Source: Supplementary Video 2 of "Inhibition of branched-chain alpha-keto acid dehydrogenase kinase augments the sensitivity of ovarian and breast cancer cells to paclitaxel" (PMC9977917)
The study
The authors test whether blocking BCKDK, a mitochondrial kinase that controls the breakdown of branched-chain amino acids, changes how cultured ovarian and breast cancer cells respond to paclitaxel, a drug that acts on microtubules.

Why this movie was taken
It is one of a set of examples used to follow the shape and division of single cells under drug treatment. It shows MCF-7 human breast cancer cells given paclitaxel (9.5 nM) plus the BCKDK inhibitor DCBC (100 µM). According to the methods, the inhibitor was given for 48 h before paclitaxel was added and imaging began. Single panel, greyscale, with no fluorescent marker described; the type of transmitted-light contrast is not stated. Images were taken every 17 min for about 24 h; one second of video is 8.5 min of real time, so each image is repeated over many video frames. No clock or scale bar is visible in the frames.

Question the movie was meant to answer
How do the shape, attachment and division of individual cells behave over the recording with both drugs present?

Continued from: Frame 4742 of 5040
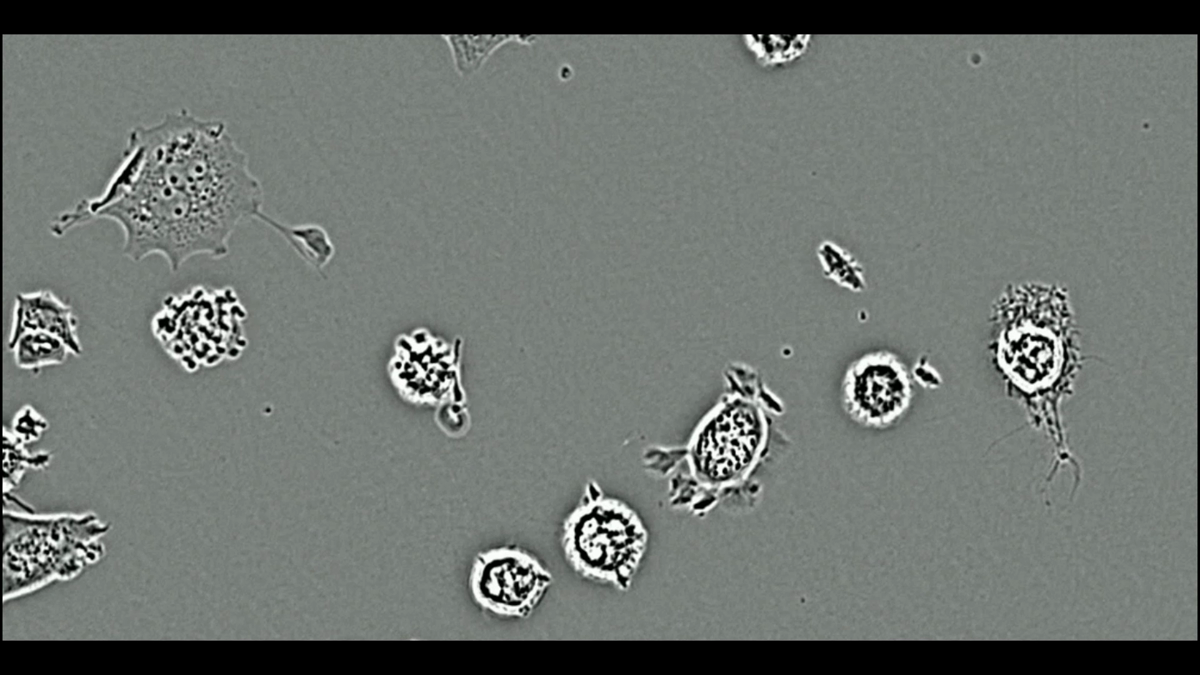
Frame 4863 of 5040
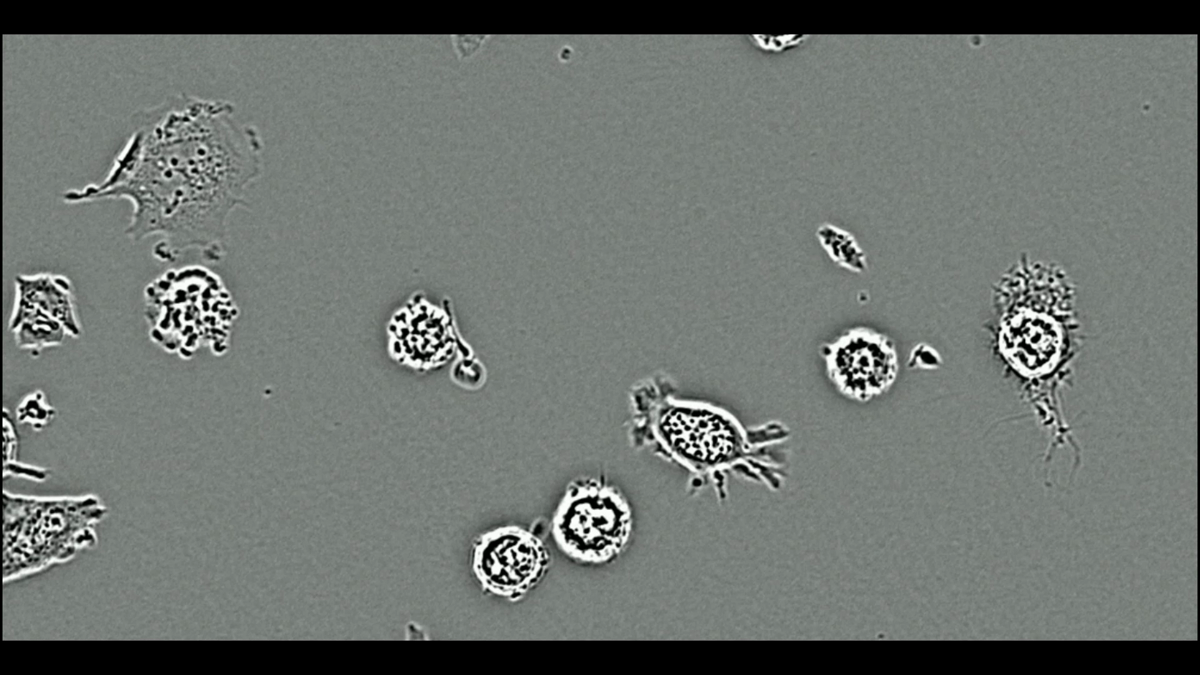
The angular cell again swaps polarity instead of migrating steadily. In one sampling step it withdraws most of its ruffles and contracts into a rounder body with two opposed tufts. In the next it stretches along the axis they marked, roughly a right angle from before, fanning one end and splitting the other into stiff-looking fingers. The surviving adhesions probably set this axis, with actin regrowing from them. Its net shift is under one body width.

The central cell, undivided about 18 hours after rounding, loses its polar spikes, briefly blebs along its lower side, then smooths into a near-sphere. It moves slightly closer to the lower cell, which also loses its points, so neither is respreading.

The formerly elongated cell keeps its one-sided fringe and branched tail, but its spreading advances no further; slippage remains likely but unproven.

The upper-left cell retracts its paddle-tipped stalk completely, first as a spiky arm, and ruffles toward the knobbly cell. Its remaining adhesions evidently gave way, yet it stays flat.

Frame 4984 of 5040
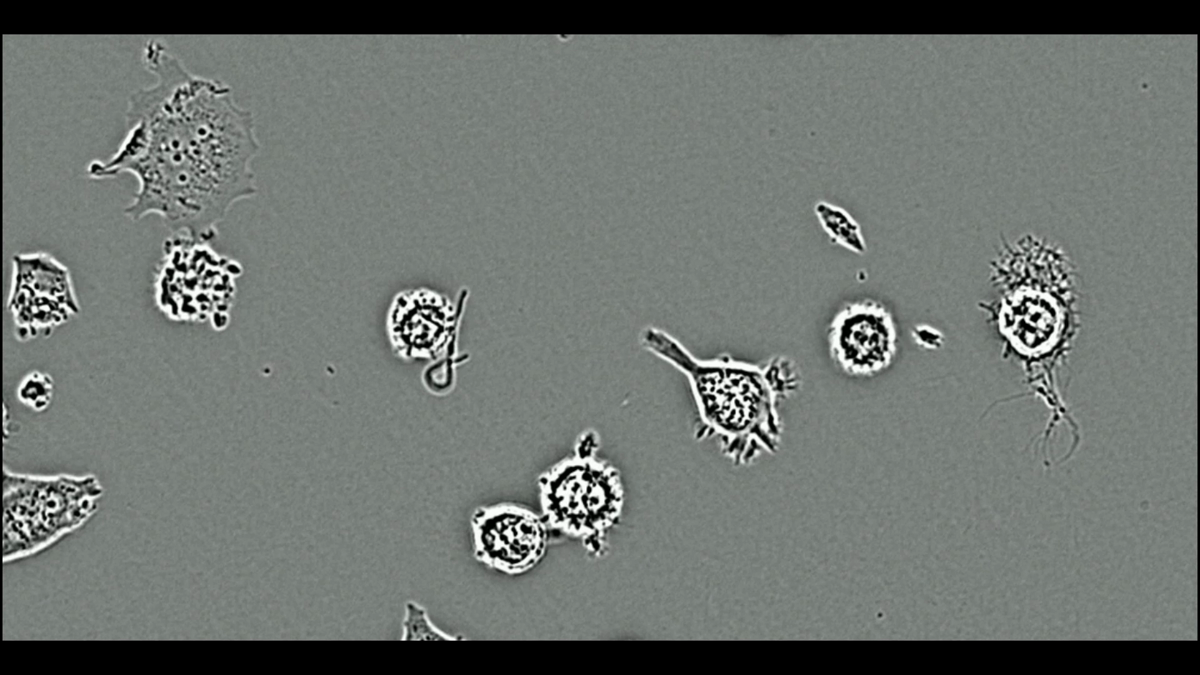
The angular cell narrows its attachment to one main arm without migrating. It first sends several arms out, including a thin, knob-tipped thread toward the central cell. One sampling step later that thread is gone, leaving perhaps a faint trace on the substrate, while the arm on the far side lengthens and ruffles gather opposite it. Contraction probably pulled the weaker adhesion free as actin assembly rebuilt the opposite edge.

The central cell loses its near-spherical outline again, first growing several lobes and then two opposed, ruffled tufts, with a small strand reaching the lower cell. Its cortex remains active, but it has no furrow or stable lamella more than 18 hours after rounding. The formerly elongated cell keeps its fringe and branched tail with little further spreading, so slippage remains unproven in both.

The upper-left cell shortens its side tail, extends a ruffle-tipped process and touches its knobbly neighbour again. The compact granular cell's swollen loop opens into a hook below a longer straight rod, so its extensions still remodel within one step.

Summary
MCF-7 cells spread by coupling actin-driven edges and contractile tension to substrate adhesions; to divide, they normally release adhesions, round up and build a microtubule spindle. Over about 24 h with both drugs, no cell followed clearly produced two daughters. The flat central cell rounded within one 17-minute step at about 5 h, stayed smooth for roughly 6.5 h, then blebbed from about 12 h, twice raising a satellite lobe and taking it back, and was still round at the end. The elongated cell collapsed at about 12.2 h, became spherical, blebbed from about 16 h and from about 19 h slowly covered more ground with a one-sided fringe and a branched tail. Both probably entered a paclitaxel-prolonged mitosis, because overly stable microtubules can keep the spindle checkpoint active; chromosomes were never clear, so slippage and early death remain unresolved. Meanwhile the angular cell repeatedly contracted, respread and changed polarity, and the upper-left cell, which appeared multinucleate from the start, became broad and flat. Some rounded cells made shifting rods and hooks. Rounding, contraction and protrusion therefore still worked, while division and stable respreading largely failed.

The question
The movie answers partly. Shape stays dynamic but diverges between cells: two flat cells round up (flat at frame 1; central round at 2102; both round at 3961), the angular cell keeps remodelling (2102, 2531, 3961, 4984), and the upper-left cell spreads (1 to 3961). Attachment is lost selectively and only partly regained, as the formerly elongated cell's fringe and tail show at 4984. No clear division is seen; the central cell's satellite lobe around 4082 was taken back by 4203. Mitosis is inferred from rounding, without visible chromosomes. Two companion recordings help to place this. With both drugs, other MCF-7 cells round, show a chromosome plate and divide within about an hour, so the combination does not block every division. With paclitaxel alone, a cell stays round and undivided for more than nine hours, so a long hold does not need DCBC. These are single examples; neither drug's share can be measured here.

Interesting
1. The lower and compact granular cells make long rods that pivot, persist and curl into hooks (2531, 3961, 4984). They could be microtubule-filled extensions, like microtentacles in detached breast cancer cells, or cylindrical blebs. I am moderately confident they are not ordinary blebs, but unsure of their content. Live tubulin and actin markers, plus brief nocodazole or latrunculin, would separate these.

2. Two cells share rounding, an undivided hold (about 6.5 h and just under 4 h), then sustained blebbing. This could mark slippage or a route towards death. In a companion recording with both drugs, a cell rounds for about two and a half hours, blebs, then flattens within about half an hour and shows many nucleolus-like bodies; cells that leave mitosis in paclitaxel are often micronucleated (PMC5717346). Neither cell here completes that flattening. The elongated cell's rounding could also have been plain detachment, which can look alike (PMC10165398). The sequence is clear in two cells; its meaning is uncertain. Histone and cyclin B reporters with a caspase sensor, with each drug alone and together, would test it.

3. The angular cell repolarises repeatedly with little net travel. Paclitaxel-altered microtubules may fail to stabilise one front, or this may be normal for isolated cells. The behaviour is clear, the cause a guess. Tracking persistence with Rac and adhesion reporters, against untreated cells, would test it.

